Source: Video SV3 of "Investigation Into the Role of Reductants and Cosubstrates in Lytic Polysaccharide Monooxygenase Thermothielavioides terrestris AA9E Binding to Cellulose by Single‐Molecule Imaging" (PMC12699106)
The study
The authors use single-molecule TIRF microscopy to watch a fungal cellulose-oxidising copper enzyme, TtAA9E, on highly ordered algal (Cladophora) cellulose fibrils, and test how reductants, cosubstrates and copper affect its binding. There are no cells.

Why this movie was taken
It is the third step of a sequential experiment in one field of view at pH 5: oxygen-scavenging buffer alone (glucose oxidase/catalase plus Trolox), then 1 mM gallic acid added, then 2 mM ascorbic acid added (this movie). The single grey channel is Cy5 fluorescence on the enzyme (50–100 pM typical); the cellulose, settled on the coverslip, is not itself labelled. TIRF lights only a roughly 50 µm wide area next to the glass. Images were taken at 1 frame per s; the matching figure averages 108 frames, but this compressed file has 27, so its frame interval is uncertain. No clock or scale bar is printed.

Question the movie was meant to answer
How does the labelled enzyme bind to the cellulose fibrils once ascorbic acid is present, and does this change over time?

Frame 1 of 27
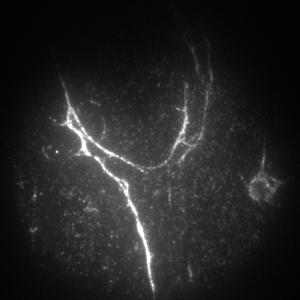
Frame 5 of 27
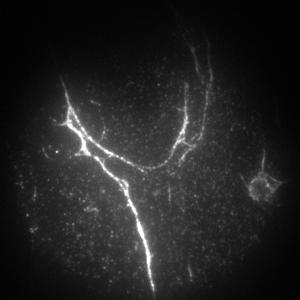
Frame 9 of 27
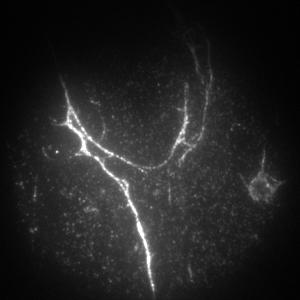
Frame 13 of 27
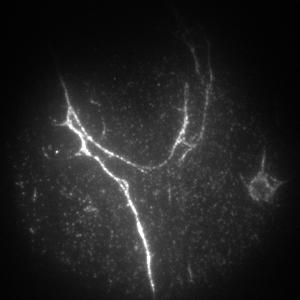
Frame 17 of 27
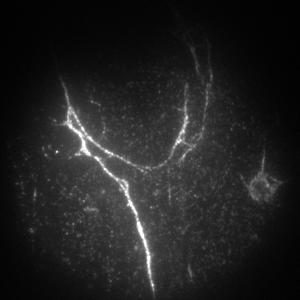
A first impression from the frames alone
Near-continuous enzyme coating is surprisingly dense for a picomolar-range enzyme. Seen: enzyme outlines the bundles almost without gaps from frame 1, while the glass and isolated fibrils carry only scattered spots. Established knowledge: AA9 affinities for cellulose measured in bulk are far weaker than picomolar, so simple equilibrium binding at 50-100 pM should leave few sites filled. Inference: a small, very tight (perhaps Cu(I)-dependent) population may have built up over the sequential steps, binding may be cooperative or clustered, or the concentration here may have been higher. A few molecules per diffraction-limited length would already look continuous, so this does not prove saturation.

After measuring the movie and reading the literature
Gap-free enzyme coat is thin and slow-changing
The enzyme seems to paint the cellulose fibres without gaps, but the thin strands carry only roughly 7 to 23 labelled molecules per micrometre and their pattern barely changes during the film, so molecules that stay a long time explain the look better than a filled surface.

The first reader saw cellulose bundles outlined almost without gaps and asked how a picomolar enzyme could do this. The outline is real: along traced paths, all 193 positions of the curved strand and all 194 of the main bundle outshine 95% of the glass in frame 1, without drift. Part of the thick bundle is clipped, and the thin strand is beaded when enlarged.

Using on/off steps of single spots as the unit, ten unclipped segments carry 7-23 labelled molecules per micrometre, as lower bounds. The same strands carried about 4-7 before ascorbate. One row of enzyme-sized places would hold some 250 per micrometre (inference), so the thin strands are far from full. The bulk partition coefficient of a related reduced enzyme on swollen cellulose predicts roughly 3-17 per micrometre for bundles of assumed size, so the density alone does not demand picomolar affinity.

What stands out is how little the coat changes. A coat made only of the paper's 14 s and 60 s binders would read 53-77% of full exchange. The real one reads 6.5% (95% CI 5.1-8.1), and 10 of 10 segments fall below 15%. The test can see exchange: replacing half of the real coat with 15 s or 60 s molecules gives 40% or 24%. The coat fades 13-18%, near or above the 12% expected from published bleaching without replacement. Timing rests on a 4 s interval, supported by glass kinetics.

The paper counts events; the picture shows occupancy. Its rare, untimed long events could make up most molecules present. In SV1 the exchange reading falls as the coat builds.

Against this: bright glass spots also exchange little; SV10 reads 16% and later fades less than bleaching predicts; and my illustrative long-stay model reads 15-18%, above SV3. Low exchange also appears before ascorbate and with apo enzyme (4 of 4 other movies tested), so nothing ties it to Cu(I). Dose in this step is unstated, so extra enzyme cannot be excluded.

Cel7A on the same cellulose at the same dose has an effectively immobilised fraction, and congestion at very low dose was reported (PMC6969433). What is left is a count and an occupancy view for an LPMO. Unclipped raw data with a wash-out, or bleaching one stretch and watching recovery, would decide it.

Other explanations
1. Ordinary weak binding on a thick bundle. For: reduced NcAA9C on PASC partitions at 1.55 L/g, which at 75 pM gives about 3-17 molecules/um for bundles of 100 x 300 to 300 x 500 nm (arithmetic, assumed sizes): the density alone needs no tight state. Against: it predicts exchange, not seen in 10 of 10 segments; PASC is more accessible than algal cellulose. 0.15 as sole cause.
2. More enzyme in this step, or gathered over the steps. For: dose of each step is not stated. Against: Fig. 4 states the same enzyme concentration and SV10 still shows a coat. Supply check: about 2,100 molecules in frame 1 (clipped) against 3,000-6,000 in the column above, if 100 um tall (assumed). May contribute; cannot be settled.
3. Static light that is not bound enzyme (autofluorescence, halo, uneven clipping) lowering the exchange reading. For: glass peaks also read low. Against: same fibrils dim in SV1 and SV2; fibrils nearly invisible with stripped enzyme (Fig. 3C, D); tight local background leaves readings low. 0.15.
4. Cooperative binding or clustering. For: beads. Against: random counts or fibril thickness also give beads; steps on fibril and glass are alike (19.8, 18.2). Not needed, not excluded. 0.05.

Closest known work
Nearest: PMC6969433 (opened): TrCel7A on the same acid-polished algal cellulose at 50-100 pM, about 80-85% short and 15-20% effectively immobilised; unpolished cellulose congested even at very low enzyme. Left as new: a count per um and an occupancy-weighted exchange reading for an LPMO coat.
PMC12699106 (source, opened): coating, event-weighted dwell times, 1-2% long class.
PMC5798298 (opened): ascorbate lowers Kd from 9.5 to 4.4 uM and doubles capacity of NcAA9C on PASC; bulk only.
PMC5638905 (opened): AA9 LPMO stays put about 1 min by AFM; no class of many minutes.
PMC4180464 (opened): nanomolar Cel7A class hidden below weaker ones; other enzyme.

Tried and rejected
Grey-level comparison between movies (files may be scaled separately) was replaced by step calibration in each. Thresholded-skeleton coverage was replaced by traced paths. Matching Fig. 2 pixels was impossible (figures not on disk). A check returned nothing and was rerun as 32 and 33. SV10 density not quoted: crowded steps. An ascorbate-specific tight state is rejected as a claim: low exchange also before ascorbate. The 2%/5000 s model is kept only as illustration: it reads higher than SV3. SV12 and SV8 not opened (five-movie limit).

